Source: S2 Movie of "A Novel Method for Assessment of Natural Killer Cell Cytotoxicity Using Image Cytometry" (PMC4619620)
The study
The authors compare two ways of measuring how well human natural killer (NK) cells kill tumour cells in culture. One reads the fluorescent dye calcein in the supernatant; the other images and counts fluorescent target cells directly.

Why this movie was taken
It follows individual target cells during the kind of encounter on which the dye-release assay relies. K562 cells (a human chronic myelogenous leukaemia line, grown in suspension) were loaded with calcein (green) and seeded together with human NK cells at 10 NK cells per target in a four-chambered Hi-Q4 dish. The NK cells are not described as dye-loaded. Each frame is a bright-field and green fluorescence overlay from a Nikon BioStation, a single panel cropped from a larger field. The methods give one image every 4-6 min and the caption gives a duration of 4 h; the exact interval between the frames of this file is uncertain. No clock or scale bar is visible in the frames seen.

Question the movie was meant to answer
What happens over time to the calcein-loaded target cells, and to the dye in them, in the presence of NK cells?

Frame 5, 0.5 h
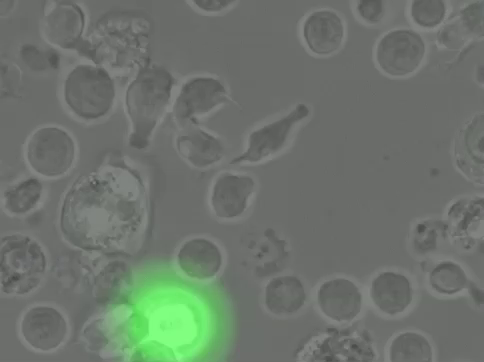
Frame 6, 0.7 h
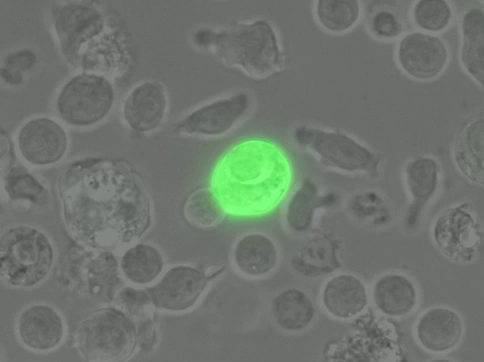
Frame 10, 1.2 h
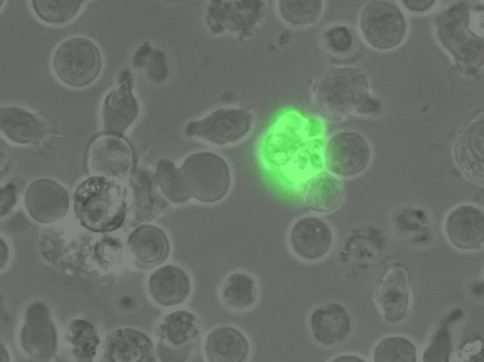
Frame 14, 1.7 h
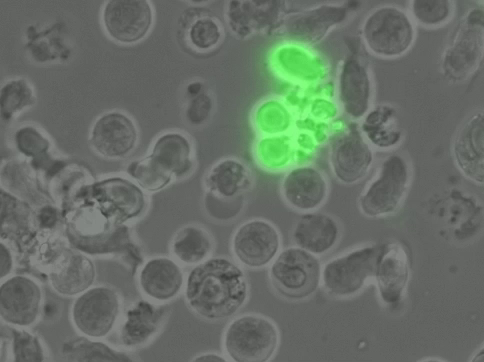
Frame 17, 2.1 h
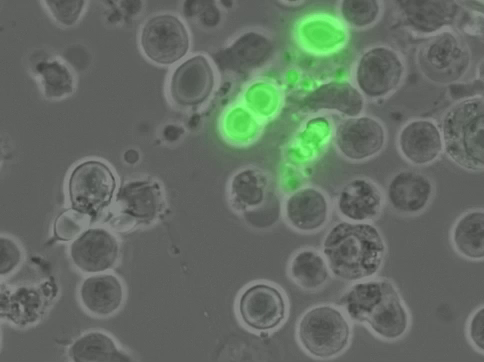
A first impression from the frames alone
Fragmentation is polarised: fine vesicles form on the NK-facing side, large smooth lobes on the free side. Seen: at 0.8-0.9 h the ragged edge and small bleb lie where unlabelled cells touch the target, while the opposite side is one or two smooth round lobes. By 1.5-1.7 h the contact side is a froth of small vesicles and the free side is the stable paired lobes. Known: apoptotic blebbing is driven by cortical contraction and need not be polarised, while perforin damage and membrane repair can shed vesicles locally. Inference: a local hit or repair response at the contact may set fragment size, so the small, possibly leakier pieces would come from the synapse side. Alternatively, NK cells may simply gather on, or mechanically shred, the side already blebbing.

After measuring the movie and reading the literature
Small fragments near killers: one ordinary apoptotic cell
As one leukaemia cell broke up among natural killer cells, its small pieces lay roughly on the side where unlabelled cells touched it and its large smooth pieces mostly on the other, but with one cell, a contact elsewhere just beforehand and an uneven cell interior, this cannot be told from ordinary lopsided apoptosis.

The tests that would decide this, many target-killer pairs and drug-killed K562 without NK cells, cannot be run: there is one followed K562 target and no such control. The claim below covers that one cell.

The first reader saw small vesicles on the side facing unlabelled, probably NK, cells and large smooth lobes on the free side. The arrangement is partly real. At frame 6 the target is round. One frame later a ragged patch with a small bleb lies at the right beside two unlabelled cells, with smooth lobes left and below. By frames 13-14 a smooth pair sits at left and small pieces at the middle and right, but a third large lobe sits at the top. Marked by hand, small pieces face the mean contact direction within 55 degrees in seven of seven scorable frames, though within 30 degrees in only two, and lie nearer to an unlabelled cell than large pieces do. These are repeated views of one object, and allowing for that gives p = 0.12. Only seven of fourteen separate contacts lie within 45 degrees of the froth, and four lie beyond 60. An unvalidated automatic texture measure did not recover the pattern. Marking was not blind.

The cause is untested and the evidence leans against a local hit. In frame 6 the cell clearly touching the target is at lower left, away from the later froth. The target is already uneven, with a large round body at upper left and granular material at right; froth then appears at right and a smooth round lobe at upper left. Uneven contents could give mixed fragments unaided, although rotation between frames cannot be excluded. Small pieces are probably microns across, ordinary for apoptotic bodies and large for repair shedding (inference from cell size). Three of three large lobes stay smooth to the end despite later neighbours, weak evidence because the cell is already dead. NK cells staying on the blebbing side fits equally well with the 6 min interval, which follows from Fig 1d stamps.

S1 offers no matched test: another line losing dye, and one cell blebbing on two sides without contact in view.

The paper reports the break-up and dye retention and prints this cell, without discussing polarity; Figs 2 and 3 show only low-magnification counts. Unequal packaging in apoptosis without killers is known in monocytes. NK-triggered blebbing and synapse-side repair are known separately. What is left as new is only a possible link between fragment size and the killer-facing side. My judgement: ordinary lopsided apoptosis about 65%, NK cells gathering on the blebbing side about 20%, a local synaptic effect under 10%.

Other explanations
1. NK cells gather on or are held by the side already blebbing. For: the clear frame 6 contact is elsewhere, and froth-side contacts appear together with the froth at frame 7. Against: a 6 min gap cannot order them. About 20%.
2. A local lytic hit or repair response at the synapse sets fragment size (first reader). For: average contact-side alignment; ESCRT repair at the synapse is reported for T cells. Against: fragments probably too large for repair shedding; frame 6 contact not on the froth side; p = 0.12; no perforin, granule or membrane marker. Later, unlabelled cells lie against the large lobes (for example the single lobe in frames 23, 27 and 29-31 and the pair in frames 28-29) and 3 of 3 large lobes remain smooth to frame 31. That is weak evidence, because these are already bodies of a dead cell. About 8%.
3. Mechanical tearing by crawling cells. For: from frame 15 pieces spread apart among moving cells. Against: froth appears at frame 7 while the target is still compact. About 5% for origin, more for later scattering.
4. Imaging artefact (glow, clipping, focus). Affects frames 5, 9 and 10, but lobes and fragments show in the phase signal. About 2%.

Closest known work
Nearest: PMC4490561 (opened, passages): apoptotic monocytes form beaded protrusions giving small bodies (1-4 um) without nuclear DNA, nuclear material staying in the cell body. Same: mixed sizes and unequal sharing of contents, no killer cell needed. Differs: monocytes, strings of beads.
PMC4619620 (source, opened): same cell and break-up; no polarity claim.
PMC8323222 (opened, passages): NK killing of epithelial cells; lytic granules linked to actin loss and bleb formation, especially at dynamic membrane sites. Differs: adherent cells, necrotic mode, not fragment size.
PMC9288431 (opened, passages; summarises Ritter 2022): ESCRT repair proteins gather in the target at the T-cell contact. Differs: repair, not apoptotic-body size.
PMC11458426 (opened, passages): breast cancer cells direct multivesicular bodies to the NK synapse. Differs: small vesicles, associated with evasion.
PMC4820656 (opened, no matching passage).
Left as new: only a possible link between fragment size and the killer-facing side, untested and seen in one cell.

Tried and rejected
Automatic phase-texture direction inside the green mask: rejected because it follows lobe edges and was not shown to find the visible froth; its result went against polarity. Total green signal as a leakage measure: rejected because of clipping and area change (6352 to 8996 px between frames 11 and 12). S1 as a repeat: different cell line and death mode. Frame-wise p = 0.001: rejected, frames not independent. First single-object estimate 0.22: replaced by 0.12 from rotating the whole series.

